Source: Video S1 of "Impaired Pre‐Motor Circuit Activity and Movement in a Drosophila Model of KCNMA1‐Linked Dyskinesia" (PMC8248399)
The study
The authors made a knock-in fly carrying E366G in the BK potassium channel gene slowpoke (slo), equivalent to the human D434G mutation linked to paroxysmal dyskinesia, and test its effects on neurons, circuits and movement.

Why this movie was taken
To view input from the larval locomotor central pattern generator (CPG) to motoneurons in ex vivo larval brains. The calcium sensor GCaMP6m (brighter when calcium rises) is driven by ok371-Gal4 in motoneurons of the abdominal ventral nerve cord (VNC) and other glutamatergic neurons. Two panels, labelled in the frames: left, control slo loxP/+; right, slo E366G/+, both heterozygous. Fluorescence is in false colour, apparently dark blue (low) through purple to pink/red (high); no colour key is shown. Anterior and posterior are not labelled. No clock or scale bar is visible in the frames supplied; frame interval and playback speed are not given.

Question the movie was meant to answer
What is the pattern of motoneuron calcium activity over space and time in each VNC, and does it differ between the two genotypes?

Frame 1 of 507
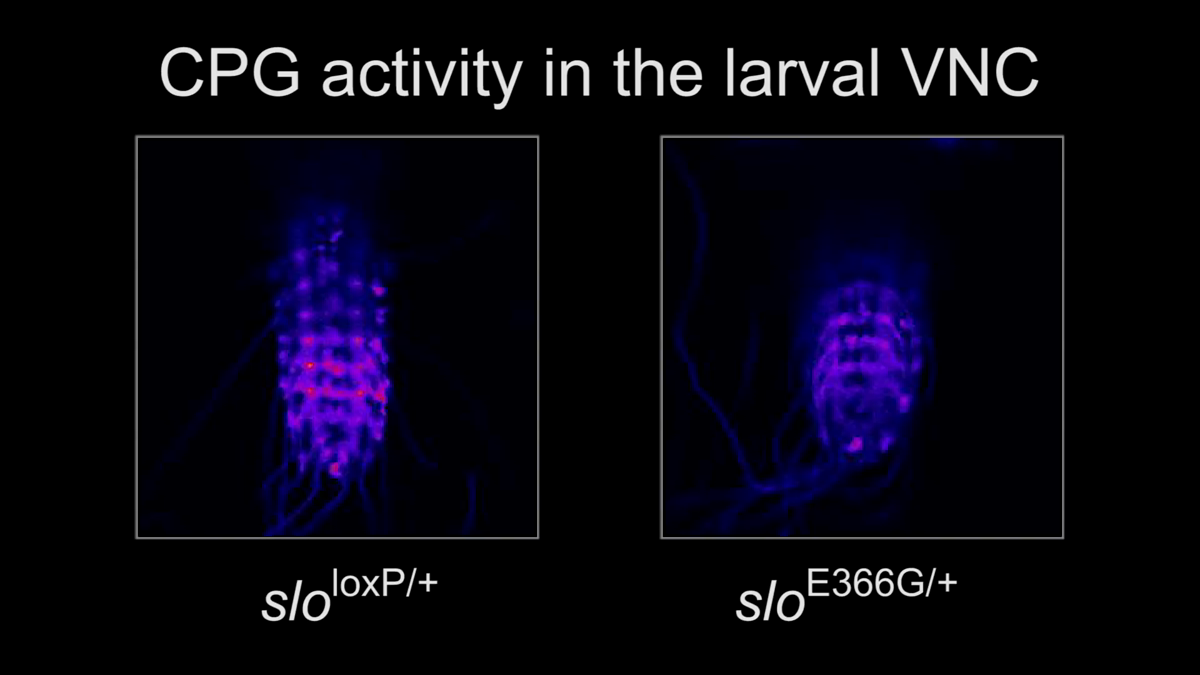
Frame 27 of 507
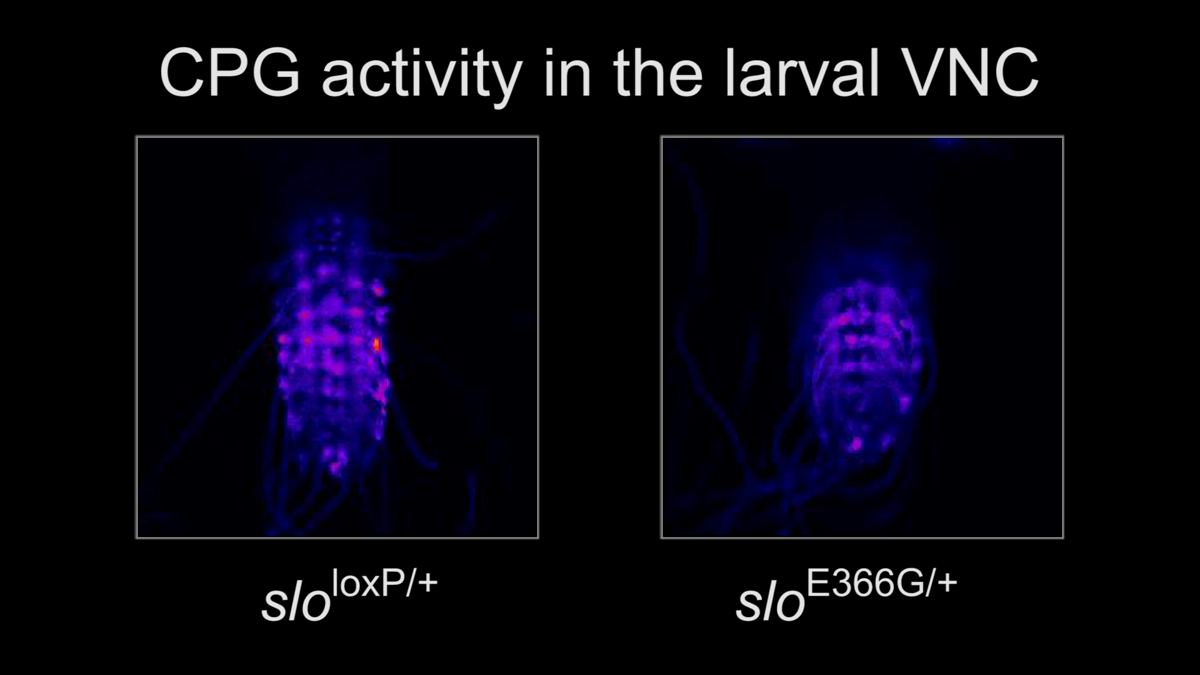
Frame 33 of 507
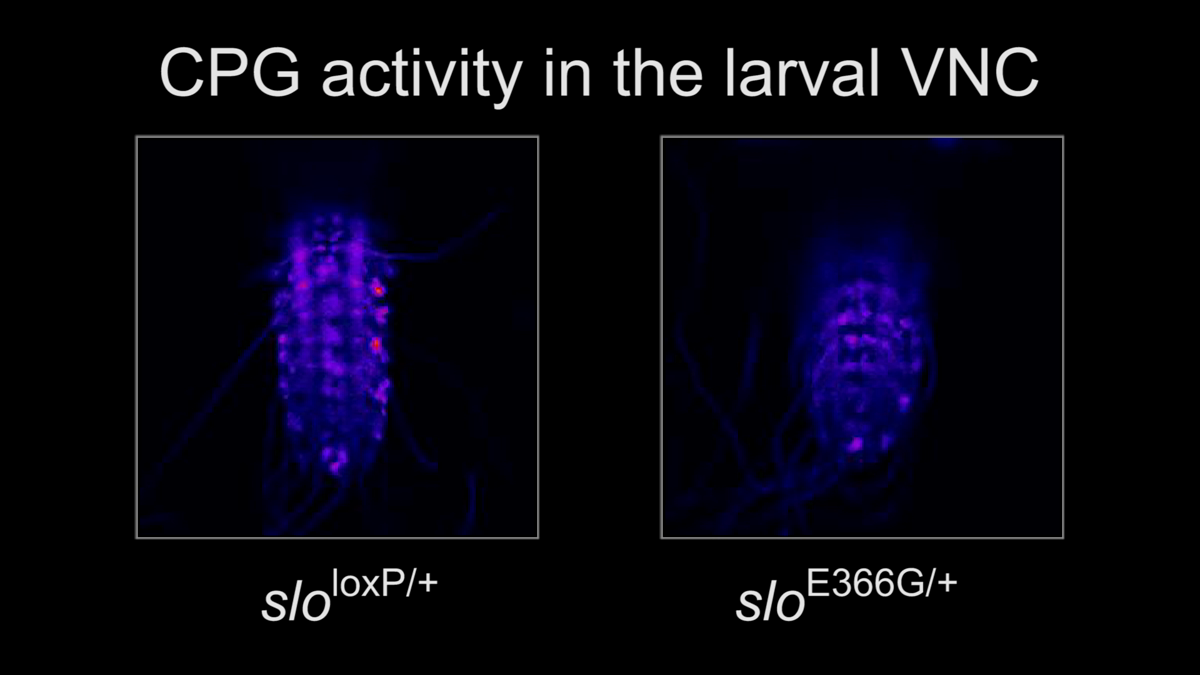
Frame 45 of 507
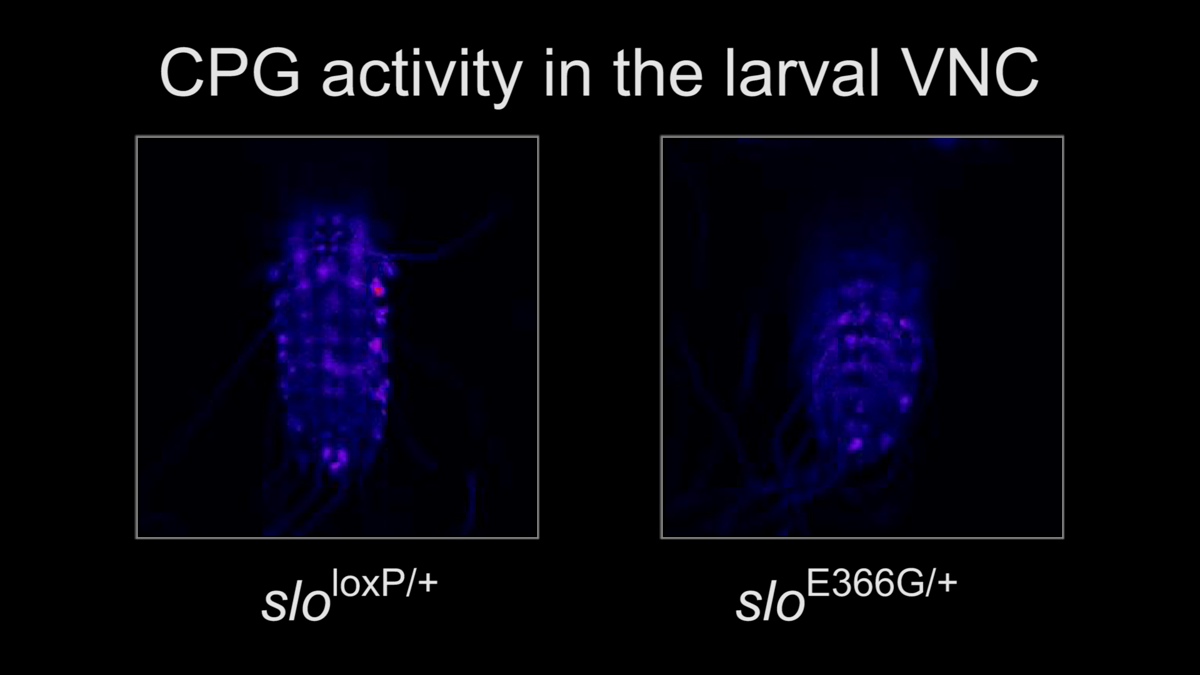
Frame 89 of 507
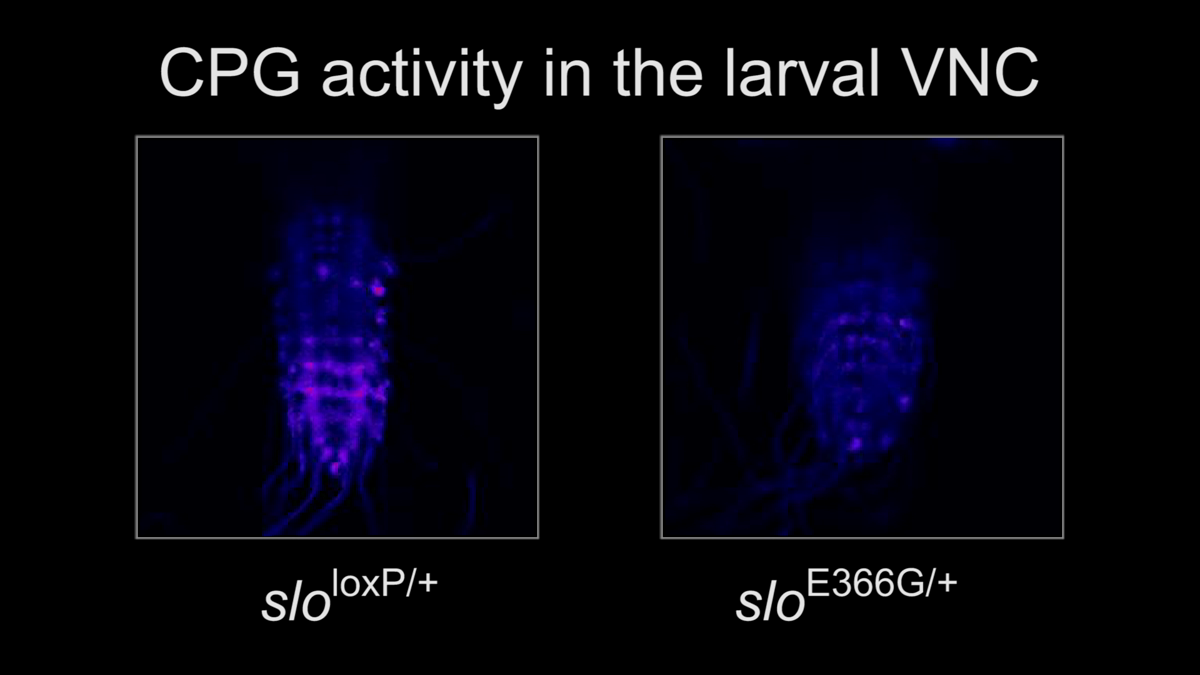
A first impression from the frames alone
E366G/+ motoneurons rarely carry waves, and their weak bilateral rises never become a travelling front. Seen: E366G/+ carries two forward waves (ending near 38; running forward at 164-178), then only small rises peaking near 329, 366 and 491. In those rises the in-focus segments peak within about two frames of each other. Control carries seven forward waves and one failed burst. When E366G/+ does carry a wave, segment order and delay resemble control. Inference: wave ignition and propagation may be separable, and altered BK function may keep premotor excitation below ignition while sparing propagation. This would be an interesting locus for a BK dyskinesia allele, but n is one cord per genotype, and health and focus differ.

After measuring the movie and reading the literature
Mutant cord's weak rises peak almost together
In one fly larva nerve cord carrying a movement-disorder mutation, the two strong bursts of motoneuron activity swept forward, while two of three weak rises peaked in all measured segments almost at once; one of these still faded in a tail-to-head order, so 'never travels' is too strong.

A larva crawls forward when motoneuron excitation passes from tail to head. An isolated cord still makes such waves. The movie compares one control cord with one cord heterozygous for a BK channel mutation equivalent to a human dyskinesia allele.

The claim that needed most care, that the weak mutant rises never travel, does not hold as worded. Of three weak rises, at frames 329, 366 and 491, the last is too broad to time. The other two peak within about a frame from A8 to A3. When the mutant's own second wave is shrunk to the size of the 366 rise, its peak delay is still six to nine frames, so the near-synchronous peak at 366 is real; at 329 the separation is marginal. Yet the 366 rise fades in forward order, by 4.9 frames from A8 to A3, beyond a zero-lag simulation and close to the second wave's 4.3. It could be a small, fast or blurred wave. Two of two timeable rises peak almost together; one of the two still has a forward-moving end.

The other part of the observation also holds only partly. The mutant has two large travelling events against seven control fronts and one failed burst. Their order is normal. The delay is not: the second passes A7 to A4 in about 1.8 s against 6.5-11 s in control, as the paper found across cords (Fig. 3I). A clean split between ignition and propagation is therefore not supported.

The rarity and weakness of waves are in the paper, and this recording is evidently the one plotted in Fig. 3C and D. Synchronous activity without a following wave is known in wild-type cords. What is left is a small timing detail in one cord. It may bear on scoring: Fig. 3H suggests this cord was scored with at least three waves, and Fig. 3I gives 15 times for 24 amplitudes, several near one frame. That is inference from dot plots.

No cause was tested. A premotor site is plausible, since in adults cholinergic but not glutamatergic restoration brings the motor defect back (Fig. 5D), but that was adult activity, not larval waves. Focus, tilt and health of this single cord remain open.

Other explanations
1. Small, fast forward waves blurred by GCaMP and 0.59 s sampling. For: forward decay at 366 and 329, A7-A4 intervals overlapping the shrunken wave. Against: A8-A3 peak lag at 366 well below the shrunken wave. 20%; overlaps the best explanation.
2. Ordinary failed synchronous activity: wild-type posterior activity lacks a following wave in 23 +/- 24% (PMC4637366). Against as a full account: mutant rises include A3-A4, and rise over 18-28 frames against 5-8 in control bursts (different segments, A6 and A7). 15%.
3. Synchronous inter-wave drive to lateral transverse motoneurons (PMC10409504). For: at 366 and 491 the increase is largely a lateral strip. Against: one-sided strip, tilted focus, pools not resolved. 5%.
4. Focus change or scatter. For: similar fractional change in all segments, drift at 491. Against: nerves brighten and 366 maps like wave 2 (r = 0.84). 10%, higher for 491.
5. Poor health of this cord: activity fades and n = 1; not excluded for the timing, though the paper's group difference argues against it as the cause of rare waves.

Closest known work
Nearest for the event type: PMC4637366 (Pulver 2015, opened passages): wild-type isolated cords, ok371-Gal4, synchronous distal activity without a following wave. Nearest for the allele: PMC8248399 (source, opened): same recording, fewer, smaller, faster waves. Left as new: near-synchronous peaks over A3-A8 in 2 weak rises of one E366G/+ cord.
Others, passages opened: PMC10409504 (Liu 2023), synchronous inter-wave activity in normal animals; PMC11965661 (2025), events that trigger no chain, 27.5% in L1 and 20% in L3; PMC3628981 (2013), slo loss of function shortens cycle and quiescence, opposite in rate; PMC4829418, A27h/GDL propagation circuit, no BK change; PMC11292952 (Dscam2), weaker fictive bursts, no intersegmental timing. PMC9275823 (KCNMA1 mice) seen only in search results.

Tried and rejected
Repeated frames: only the first pair is near-identical. Saturation: segment means stay at or below about 53. Drift below 1 px. A first shrunken-wave test used peaks only and made the weak rises look fully synchronous; the fuller test with peaks, rises, decays and a zero-lag null did not support that for decay at 366. Half-rise times do not discriminate (wide intervals). Raw onset and A7-A4 cross-correlation are insensitive. First-component share (0.98-0.99 weak, 0.96 wave 2, 0.81 wave 1, 0.53-0.77 control) fits synchrony but depends on window and blur. Spatial maps: 329, 366, 491 correlate 0.68, 0.84, 0.54 with wave 2. Searches found no later BK gain-of-function paper on larval cords; not proof of absence. The tests that would settle cause (more cords, cell-restricted E366G, acute BK block) cannot be run here.

